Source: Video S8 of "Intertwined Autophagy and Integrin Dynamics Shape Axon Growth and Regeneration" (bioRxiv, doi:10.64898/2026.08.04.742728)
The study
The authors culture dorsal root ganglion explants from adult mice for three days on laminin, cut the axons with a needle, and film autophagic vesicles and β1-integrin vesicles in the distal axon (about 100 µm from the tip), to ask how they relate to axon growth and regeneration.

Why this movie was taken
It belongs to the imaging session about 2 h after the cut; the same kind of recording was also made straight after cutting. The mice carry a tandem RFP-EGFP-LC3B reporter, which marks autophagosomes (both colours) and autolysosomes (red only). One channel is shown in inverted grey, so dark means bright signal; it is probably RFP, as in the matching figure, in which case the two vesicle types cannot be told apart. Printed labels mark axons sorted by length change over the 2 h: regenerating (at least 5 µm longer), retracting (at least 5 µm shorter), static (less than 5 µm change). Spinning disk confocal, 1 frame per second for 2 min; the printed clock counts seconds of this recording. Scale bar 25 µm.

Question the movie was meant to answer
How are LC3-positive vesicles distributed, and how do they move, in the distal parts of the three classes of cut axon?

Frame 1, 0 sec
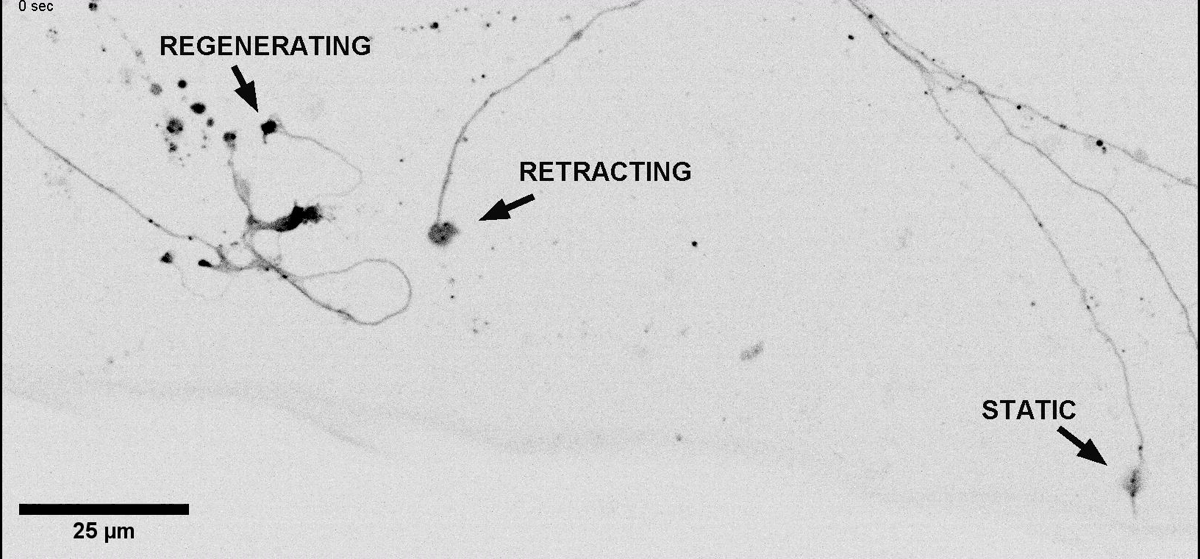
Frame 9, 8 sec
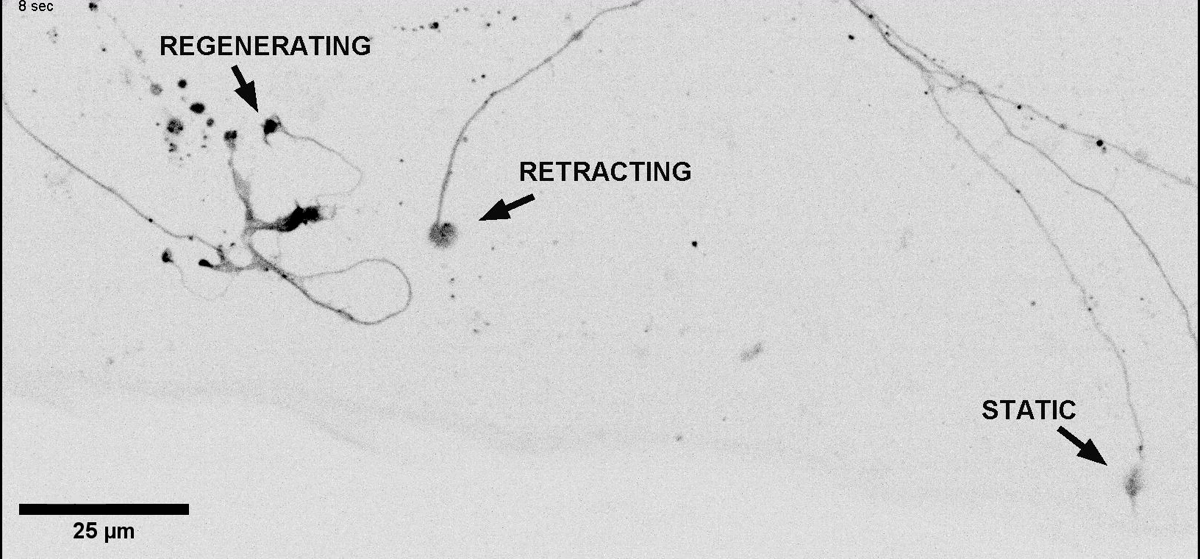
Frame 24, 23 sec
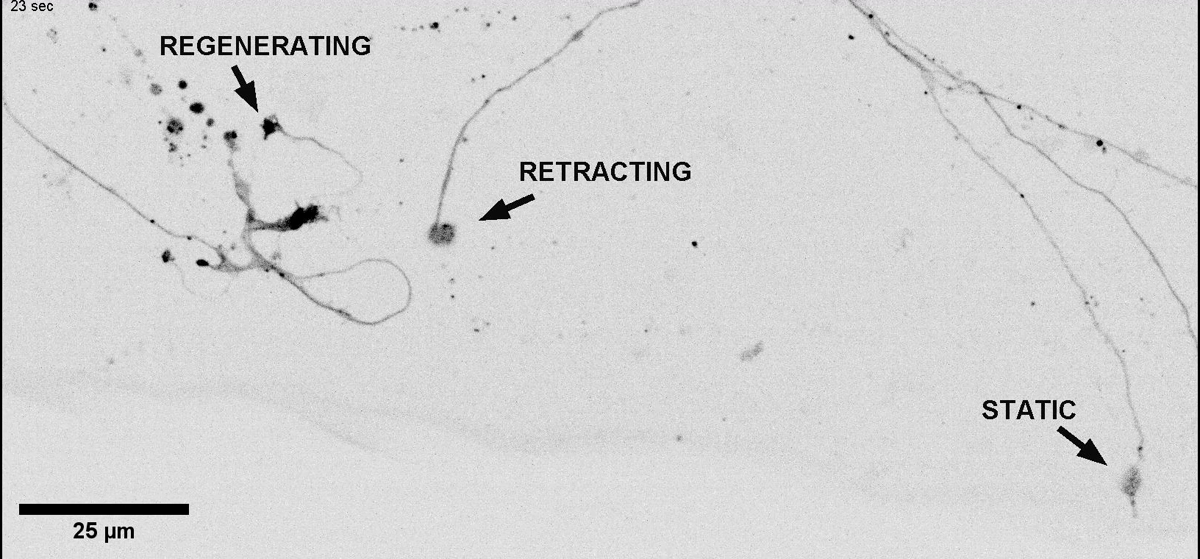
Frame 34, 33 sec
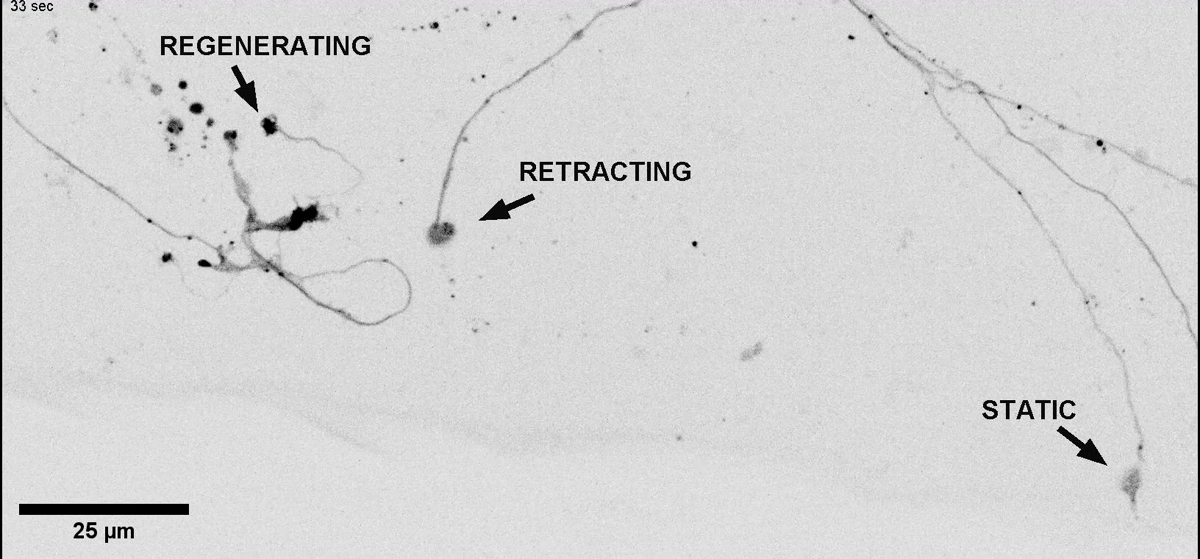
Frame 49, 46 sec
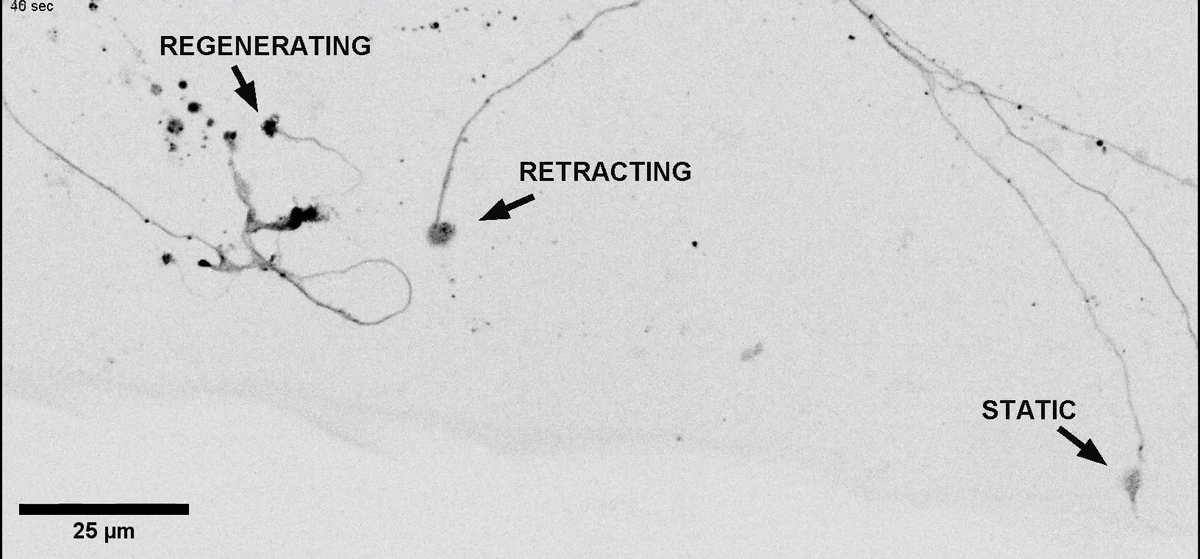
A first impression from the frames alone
A single LC3 vesicle makes a long run into and around the new arbor without a clear reversal. Seen: one punctum is followed from the entering shaft across the branch point and round the loop, about 55 µm in 51 s (about 1.1 µm/s), passing stationary puncta without a visible stop. Established: axonal autophagosomes and autolysosomes usually move toward the soma once they leave the tip. Inference: a kinesin-carried LC3 carrier is supplying the rebuilt arbor with membrane, degradative capacity or receptor cargo. It could also be a lysosome or endosome carrying LC3. One vesicle does not show how common this is.

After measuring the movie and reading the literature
One LC3 vesicle runs outward through regrown axon
In the one regrowing sensory axon examined, a single spot carrying the autophagy marker LC3 travels about 58 micrometres away from the cell body in under a minute, passing parked spots, which fits a class of outward traffic that the paper already counts.

What cannot be tested here comes first: the vesicle's identity, its motor, its cargo and how common such runs are. The movie has one channel and shows one regenerating axon.

The reader's vesicle is real, as 1 event in 1 regenerating axon. Along the line from the entering shaft, over the branch point, through the thin strand and around the loop, a kymograph shows one diagonal. The spot covers about 36 µm continuously and 57.6 µm by frame 54, at about 1.1 µm/s, slowing to 0.67 µm/s at the top of the loop. Its local signal averages 70 grey levels against 6 to 12 for the same track moved off the axon. A directed search finds it outward but not backward. Spots on the same shaft stay parked, so drift is excluded.

Against a clean reading: the spot is unresolved at three parked or bright places, and after about frame 33 the video encoder nearly stops refreshing the picture. In some frames the spot is below noise or an old position lingers, so the second part lies on the expected line but cannot exclude a pause, small reversal or second vesicle. Arrival at the growth cone is not shown.

Direction holds. In Figure 4A the authors' own measured segment runs from shaft through loop to tip. Which side of the loop comes first is inferred.

The likely meaning is ordinary. The authors class vesicles as anterograde beyond 5 µm toward the tip, and report 15.3% of autolysosomes but 1.6% of autophagosomes as such in regenerating axons. The spot is therefore most likely an autolysosome or an LC3-bearing late endosome or lysosome, an inference. Outward LAMP1 carriers in PMC7478246 are somewhat faster, 1.5 to 1.7 µm/s; kinesin transport is reasonable but not shown. Fast runs over 20 µm appear in 3 of 4 other movies opened, but none is a known outward run in a regenerating axon: in S5 and S6 the soma side is unknown, and in S7 the run goes toward the soma. None of the 4 other axons traced in this movie shows such a run.

'Supplying the rebuilt arbor' is not supported beyond direction. No delivery, cargo or enrichment is seen, and the paper's anterograde autolysosome fraction does not rise in regenerating axons (15.3 against 19.3%, P = 0.74). I found no speed or run length in the parts of the paper read, and Fig. 5 was not opened. What is left as new is one described example of a reported category. Run-length and speed distributions from raw two-colour data with a lysosome marker would decide more.

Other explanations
The first two concern identity, the next two the track; they are separate questions, so the percentages do not sum to 100.
Autophagosome moving outward, about 12%: not excluded, no green channel; against it, only 1.6% of autophagosomes are anterograde in this class.
A special regeneration supply stream, about 5%: one vesicle, no delivery seen; the paper finds no rise in anterograde autolysosomes in regenerating axons (15.33 vs 19.29% before the cut, P = 0.74).
Two or more vesicles joined by eye, about 7% for f1-35 and about 15% for f35-54: for it, joins unresolved at f5-6, f9-10 and f19-21 and gaps at f36-41; against it, matching speed and brightness on both sides and no second outward diagonal in f1-35.
Retrograde in the loop part, about 4%: possible only if the thin strand is the distal end of the loop; the shaft part is outward in any case.
Drift, focus or noise, under 1%: parked puncta on the same path stay put and decoy means are low.

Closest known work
Nearest opened paper apart from the source: PMC7478246 (opened): LAMP1-RFP carriers in rat hippocampal axons move outward very processively at 1.5-1.7 µm/s; BORC is needed for lysosomes to enter axons. Same: fast processive outward run. Differs: LAMP1 not LC3, uninjured CNS neurons, faster. What is left as new is only a described example: one LC3 run with its length and speed through a regrown loop.
PMC12005423 (opened): LAMP1 on distal autophagosomes comes from anterograde carriers, mostly non-acidic; LC3 autophagosomes use the retrograde pathway. Differs: LC3 here is on the outward carrier.
PMC5235353 (opened): amphisomes (LC3 and Rab7) scored anterograde, retrograde or stationary with a similar 5 µm cutoff. Differs: Alzheimer-model cortical neurons, no injury.
PMC7918155 (opened): review; autophagosomes mature on the way to the soma; outward endosome traffic aids regeneration. No single outward LC3 run in the passages read.
Abstract openings only, not opened: PMC13419745 (KIF1A and ATG9 in axonal autophagy), PMC6927751 (kinesin-1 outward late endosome/lysosome transport and axon growth, closest to the 'supply' idea).

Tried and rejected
Drift or focus artefact: rejected, parked puncta are fixed. Repeated frames: none exact, but the encoder nearly freezes the picture from about frame 33. Stitching of vesicles: not supported in f1-35, not excluded at the unresolved joins or in f36-54. Following it to the growth cone: failed. Automatic search in other axons: low specificity, with several scores near or below the shuffled level and some above it in both directions of one axon (S5 static, S5 grow), so only runs also visible by eye are counted. Automatic peak reading of the S6 tracks was dominated by parked spots; that run is read from the kymograph. Vesicle class by colour: not possible, one channel. S13 (two colours) was opened but not tracked, so it gives no identity evidence.

